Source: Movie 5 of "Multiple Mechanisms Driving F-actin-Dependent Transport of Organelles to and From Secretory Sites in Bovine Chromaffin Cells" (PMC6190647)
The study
The authors culture chromaffin cells from bovine adrenal glands, depolarise them with high-potassium solution (59 mM KCl) to trigger secretion, and film the F-actin cytoskeleton, vesicles and mitochondria by confocal microscopy.

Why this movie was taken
It looks at the spaces within the F-actin network, which the authors call cavities, near the edge of a stimulated cell. It shows a cortical section in the equatorial plane of one living cell at 30°C. The cell expresses EGFP-LifeAct, which labels F-actin (green); nothing else is labelled, so vesicles and other organelles are not visible. One panel, after an opening title card. An "S" marks the stimulus time. The paper's recordings last 60 s, with stimulation from 10 to 50 s; playback is 5 times accelerated. No clock is seen in the two frames checked, and the frame interval and the movie's scale are not stated.

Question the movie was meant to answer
Do the size and number of the cavities in the F-actin network change during KCl stimulation, and if so, how and when?

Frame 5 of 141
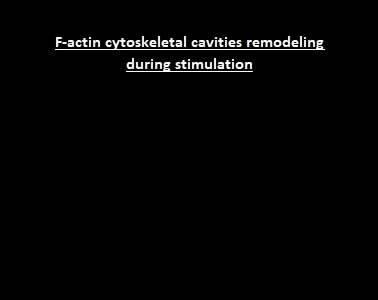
Chromaffin cells of the adrenal medulla store catecholamines in dense-core vesicles and release them when depolarised. High potassium shifts the membrane potential, voltage-gated calcium channels open, and the calcium that enters drives SNARE-mediated fusion at the plasma membrane. Beneath that membrane lies a cortical mesh of actin filaments. Work in these cells has shown it to act both as a barrier that holds vesicles back and as a scaffold that, with myosin II, helps move them. Calcium can loosen the mesh through severing proteins such as scinderin, while new polymerisation and myosin contraction can reshape it within seconds.

The experiment asks whether the F-actin-poor spaces in this mesh, the cavities, change in size or number during KCl stimulation. LifeAct reports the filaments that form their walls. What occupies the cavities is unlabelled, so vesicles or mitochondria inside them could only be inferred. A cavity might widen because its walls disassemble, because they are pulled apart, or because filaments move out of the optical section.

The cell is not yet on view: this frame is only the title card, so its resting state is unknown. The title's word "remodeling" is the authors' claim, to be tested against an unstimulated baseline.

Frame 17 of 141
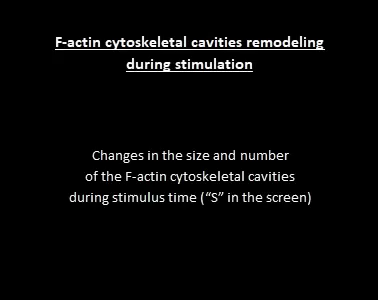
The cell is still not on view, so nothing can yet be said about its cortical F-actin at rest or under stimulation. The card now adds that cavity size and number change while the "S" is displayed, which remains the authors' claim.

Size and number are worth following separately, because they point to different actions on the mesh. If filaments between two neighbouring cavities are severed or pulled away, the cavities should merge, giving fewer but larger spaces. If existing walls loosen or are drawn apart without breaking, cavities should widen while their number holds. New openings in previously dense mesh would raise the number, and new filaments growing across a cavity would split it into smaller ones. A calcium-driven response should begin after "S" appears and exceed the fluctuations of the resting mesh beforehand; whether it reverses afterward would show if the mesh can rebuild on this timescale.

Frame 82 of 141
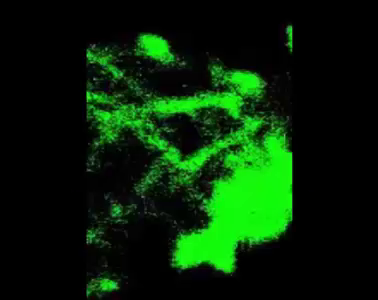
The chromaffin cell's cortical F-actin is now in view, organised as thick bundles around spaces poor in filaments rather than as a uniform sheet. LifeAct outlines one roughly triangular cavity, walled by a dense band on one side and two thinner, patchier strands that meet on the other. Its walls look weaker near one corner, and faint LifeAct inside suggests sparse filaments there or some signal from neighbouring planes. Other dark spaces are only partly enclosed, so they are harder to count as cavities.

Such a cavity could hold vesicles or a mitochondrion between load-bearing bundles, but neither is labelled. A much denser actin mass lies alongside; its signal is saturated, so filament loss or gain within it could go unseen.

No "S" is showing, so this is probably the resting mesh, though one frame cannot exclude recovery after stimulation. It shows that cavities exist without the stimulus mark, not yet that they change.

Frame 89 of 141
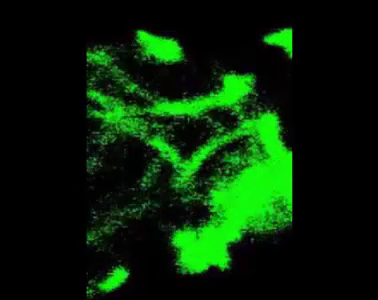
The cortical F-actin mesh is rearranging with no "S" on view, so cavity walls can change without the stimulus mark. If this is the pre-stimulus period, such turnover is the baseline that a calcium response must exceed.

The triangular cavity persists, with the vertex of its two thinner strands nearly in place, but its surroundings change progressively. The dense band joins a neighbouring F-actin patch that began separate. One thin strand becomes smoother and more arched as it meets an extension of the large actin mass, and a filament-poor gap opens between strand and mass. Inside the cavity, a small dark pocket forms beneath the band while the original clear space becomes less distinct, hinting at subdivision.

Polymerisation, bundling and myosin II tension could probably all contribute. The mass also thins along its outer edge as peripheral patches enlarge, so a tilt or focus shift could explain part of this, though the steady vertex argues against simple sideways drift.

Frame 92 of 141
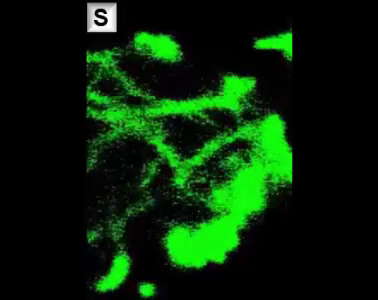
High potassium is now being applied, as the "S" marks, so the filament turnover seen up to this point was the resting baseline. In this first marked frame, the chromaffin cell shows no clear break from that trend. Calcium channels open within milliseconds of depolarisation, but solution exchange and actin severing or contraction take longer, so any response may still be ahead.

The large F-actin mass had already been losing its outer fringe before the mark, and it narrows to a thinner, curved band, consistent with filament loss, contraction or movement out of the section. The triangular cavity keeps its walls: the dense band straightens, and the arched strand becomes straighter and patchier. Its main space is clear again, while a faint strand still separates the small pocket, which supports partial subdivision. Filaments also outline neighbouring spaces more completely. A small peripheral F-actin patch appears with "S", but it could be a protrusion entering the plane rather than a stimulus effect.

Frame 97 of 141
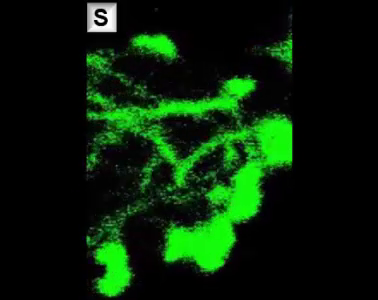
Under continued high potassium, the peripheral F-actin of the chromaffin cell is breaking up from a continuous thick band into lobes joined by narrow necks, the clearest change since the mark. The necks deepen progressively, and a small inner patch detaches from the band. Calcium-activated severing could thin the weak points while myosin II gathers filaments into foci, but thinning began before "S", so the stimulus may only be continuing that trend.

The triangular cavity does not clearly widen. Its vertex holds, the arched strand becomes smoother and more continuous, and the small pocket remains beneath the dense band, so its walls are being remodelled rather than simply dissolved. Between strand and band, filament-poor spaces become better defined, and a short strand now sets off a small pocket, hinting at more numerous cavities rather than larger ones; this needs to persist.

The small peripheral patch seen with "S" vanished almost at once while its neighbour enlarged, so it is poor evidence of a stimulus response.

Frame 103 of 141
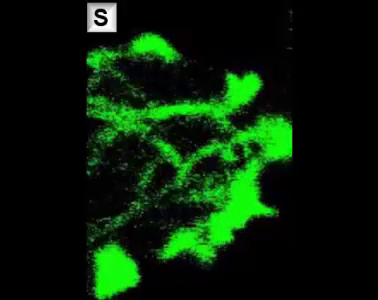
The chromaffin cell's peripheral F-actin is redistributing under high potassium rather than simply breaking down. The neck between two lobes of the thick band fills in again, while the lower lobe thins from its outer side and a weak, filament-poor seam opens across it. The fragmentation noted earlier is therefore not one-way. The middle lobe steadily extends a pointed spike outward, probably by local polymerisation, though a protrusion sliding into the plane would look similar. The small inner patch loses its compact form and becomes a diffuse mesh beside the band, consistent with severing or unbundling.

The triangular cavity keeps its vertex and its resting size. The small pocket under the dense band has filled with filaments, so that subdivision did not last. Near the arched strand, the short strand rounds into a clump; the pocket it set off becomes hazy but does not vanish, and it is clear again at the end with a second tiny pocket beside it. A space beside the vertex becomes more completely enclosed. Some small cavities therefore come and go within seconds, while at least one persists. Farther out, an F-actin-rich tip that had lengthened until shortly after "S" has gone; whether it belongs to this cell is unclear.

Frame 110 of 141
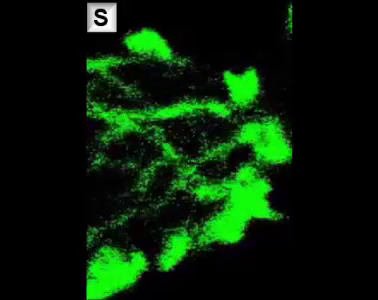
The chromaffin cell's cortical actin is now opening at its junctions while filaments gather elsewhere, so high potassium is accompanied by redistribution, not uniform loss. The bridge between the thick band's upper and middle lobes thins and parts, and a filament-poor space opens between them. It grows out of the pocket nearest the arched strand, which has persisted and enlarged, while the second tiny pocket fills in. A small round hole also appears inside the upper lobe near the end. The lower lobe pulls clear as the seam loses filaments, though a weak mesh later bridges it again.

The diffuse inner mesh recondenses into a compact patch beside the middle lobe, which argues against its earlier loosening being permanent disassembly. Calcium-dependent severing at thin links, with myosin II gathering filaments into foci, would probably give this pattern.

The triangular cavity's walls weaken: the dense band separates from the peripheral patch, and both thin strands become patchy around the vertex. About 15 s into stimulation the cavity also starts to outgrow its resting range, by roughly a quarter, as its arched strand and vertex shift away from the dense band. This favours opening and merging of cavities, but they are now poorly bounded, and the enlarging mass at the lower periphery leaves a focus shift possible.

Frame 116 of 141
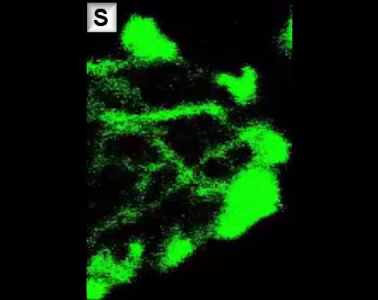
The chromaffin cell's cortical actin is now rebuilding walls under continued high potassium, so the weakening seen last time was not a lasting collapse. Both thin strands of the triangular cavity become continuous again and cross near the old vertex, while the faint filaments inside clear. The cavity's open space therefore looks larger and better bounded, without its corners moving far apart. Filaments are probably being bundled into the walls, or severed inside while the walls regrow.

Beside it, the gap between the upper and middle lobes closes outward as the middle lobe advances. The gap joins the neighbouring small space as one elongated, enclosed cavity, although filaments begin to constrict its middle at the end. The merging suggested earlier thus occurs here, but not at the triangular cavity.

The middle lobe rounds up as its spike shortens, while its inner patch thins, consistent with contraction. The lower peripheral mass fragments as the uppermost one enlarges, so tilt may contribute there.

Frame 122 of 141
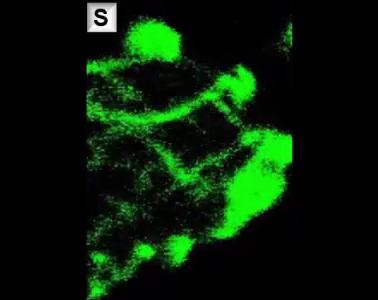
The chromaffin cell's cortical actin now enlarges its main cavity by moving walls and adding one. The dense band's outer end swings up within about 2 s and joins the peripheral patch, so the band sags behind it. The hook at that end is replaced by a thin strand that gradually becomes distinct and reaches the upper lobe. On the opposite side, the arched strand keeps moving outward. The triangular cavity thus becomes four-sided and grows from about 1.4 to nearly twice its resting area, with its vertex still in place. Because the band moves without breaking, tension or slack from myosin II and shifting attachments is more likely than severing there; the new strand could be polymerisation or filaments peeled off the band.

The elongated cavity loses its constriction, then is squeezed to a slit as the arched strand approaches and the upper and middle lobes fuse more broadly. Its enlargement by merging was therefore short-lived. The fusing lobes leave a faint filament-poor spot on the seam between them. Deeper in, strands beyond the vertex fade into diffuse mesh, and neighbouring spaces lose their boundaries, consistent with disassembly. The lower peripheral mass shrinks further into separate foci. Cavities are therefore responding individually, and a focus shift could contribute.

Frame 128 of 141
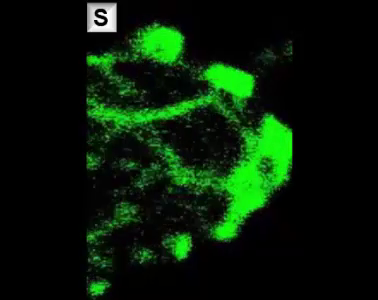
The chromaffin cell's main cavity keeps enlarging toward the cell edge, reaching about two and a half times its resting area. The arched strand completes its outward sweep, accelerating and becoming diffuse, while the slit ahead of it narrows and disappears. The thick peripheral band then forms the cavity's outer wall directly, and the cavity becomes rounder as its old floor broadens into a loose mesh. Because the strand travels before it fades, tension or pressure that pushed it onto the band and the looser filaments below is more likely than severing alone. One larger space replaces two, mostly by moving the partition, since the open area on both sides of it together changes little.

The cavity's other walls loosen too: the strand toward the upper lobe spreads into a faint mesh, and the dense band thins as the peripheral patch compacts and draws away. Within the thick band, the faint filament-poor spot becomes a distinct small hole. It sits where the upper and middle lobes fused, so it may be an incompletely filled seam that widens, or local disassembly. The mesh thus opens there even as another space is lost. Several lower peripheral foci fade, so a focus shift may still contribute.

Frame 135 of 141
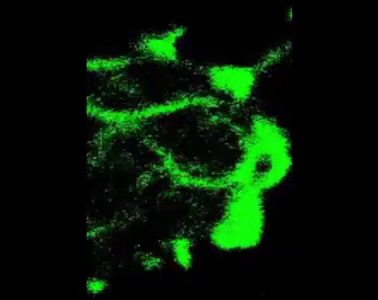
High potassium has now ended, as the loss of "S" marks, but the chromaffin cell's main cavity does not close: its enlarged space persists while its walls are rebuilt. The loose mesh that formed its floor condenses into a narrower, continuous strand joining the thick band, probably through bundling. Toward the upper lobe the wall stays patchy, and faint filaments enter the space there.

The hole within the thick band lengthens during the last stimulated frames, then becomes a compact, sharply enclosed cavity. Its persistence supports a genuine added opening, though what it contains is unknown. The lower lobe's small foot, already growing under "S", swells and fuses through its neck into a thick column around the time the mark vanishes. Polymerisation or flow of filaments from nearby could build it, as could cortex entering the focal plane; the uppermost patch shrinks meanwhile. Since "S" lasted about 40 frames, matching the 40 s stimulus, only some 3 s of recovery are seen, too little to exclude later closure.

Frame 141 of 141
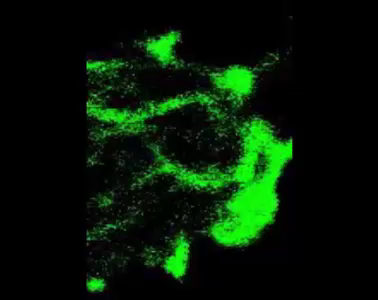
After high potassium ends, the chromaffin cell keeps turning over its cortical actin without restoring the earlier cavity pattern. The main cavity stays at about two and a half times its resting area through roughly 9 s of recovery. Its floor remains a bundle, now with a side branch running deeper into the cell, while the dense band's outer end bends toward the thick band and a loose mesh partly closes that corner. Removing the stimulus therefore doesn't quickly reverse the widening. Other work on chromaffin cells describes cortical F-actin regaining its original arrangement 40-50 s after stimulation begins [PMC5748413]; this cavity has not done so by about 49 s, although slower recovery remains possible.

The hole within the thick band persists but narrows from round to slit-like as the band extends an outward spur. Tension along the band could squeeze it, as could filaments growing from its walls. The lower column fills out at its waist, then its inner foot loses filaments, suggesting local redistribution, though a focus shift remains possible.

Overall, this cell supports a change in cavity size: one cavity grew progressively from about 15 s into stimulation and then stayed wide. Evidence on number is weaker: cavities merged, split and opened without a steady trend, and the mesh was already remodelling before "S".

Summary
Chromaffin cells release catecholamine vesicles when depolarisation admits calcium. Their cortical F-actin can restrain vesicles, and it also supports their transport. Assuming about 1 s per frame (inferred from "S" lasting 40 frames), the cell is filmed from frame 82 (0 s), with potassium from about 10 to 50 s.

LifeAct showed bundles enclosing filament-poor cavities, already remodelling before "S". During the first 15 s of stimulation (frames 92–106), the thick peripheral band narrowed and broke into lobes, and small pockets opened or filled, but the triangular cavity kept its resting size. From about 25 s (frame 107) it grew steadily. Its arched strand swept outward, and between 35 and 40 s the outer end of its dense wall swung up to a peripheral patch, making it four-sided. By about 46 s (frame 128) the strand had reached the thick band and the slit between them was gone. The cavity stayed wide through roughly 9 s of recovery, with a rebuilt bundled floor. Severing, polymerisation and myosin II tension could all contribute; none was measured.

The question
The movie answers this partly. Size changes: the main cavity's area varied by about 15% around its mean before "S", stayed there for 15 s of stimulation, was roughly 1.2 times that mean at 107–110, 1.4 at 111–116, 1.9 at 119–122 and 2.5 from 126, with no closure by 141. The final figure lies between 2 and 3 depending on where the wall is drawn. Wall displacement accounts for much of this growth, because the strand can be followed as it moves. Number also changes, but without a steady trend: the pocket under the dense band filled by 103; another beside the arched strand persisted and merged into an elongated cavity by 110–116; that cavity was squeezed out by 126, and a hole in the thick band opened and persisted.

Potassium cannot be established as the cause. The cavity's growth exceeds the baseline fluctuation and stops near the end of "S", but the field as a whole rearranged about as much per 10 s before and after the stimulus as during it. There is one cell, no unstimulated control, and a baseline of only 10 s. LifeAct signal in the field also fell by about 30%, mostly during "S", so F-actin loss, bleaching or a focus shift could thin walls; the display is saturated, so actin content cannot be read from it.

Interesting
1. The arched strand swept outward, slowly from about frame 100 and faster until about 126, while the vertex beside it shifted inward by only about a sixth of the cavity's depth, mainly in 106–118, and then stayed put. The vertex may be an anchored crosslinking hinge, with the strand pulled by myosin II or pushed by something unlabelled in the cavity. Confidence: high for the sweep, low for its cause. Test: co-image α-actinin, myosin II, vesicles and mitochondria, or laser-cut the strand and measure recoil.

2. A hole appeared inside the thick band, faint at 122 on the seam where two lobes were fusing, distinct by 128 and slit-like at 141. It could be an unfilled seam, local disassembly, or actin around an organelle. Another film of this study, with vesicles labelled, shows an F-actin ring near the cell edge with a vesicle at its rim; that ring fills in by the end of stimulation, whereas this hole persists. Confidence: high that filaments are sparse there, low about contents. Test: vesicle and membrane labels with an extracellular dye, in fast volumes.

3. Peripheral F-actin masses swelled and shrank in sequence: the lowest was largest at about 106–110 and reduced to small foci by 122; the uppermost doubled between 110 and 116 as the lowest shrank, and was small again by 135. This could be protrusions, contractile foci or cell tilt, and the opposite changes at two ends make tilt worth excluding. Confidence: moderate for the sequence, low for the cause. Test: volumetric imaging with a membrane marker, unstimulated controls, and myosin II or Arp2/3 inhibition.

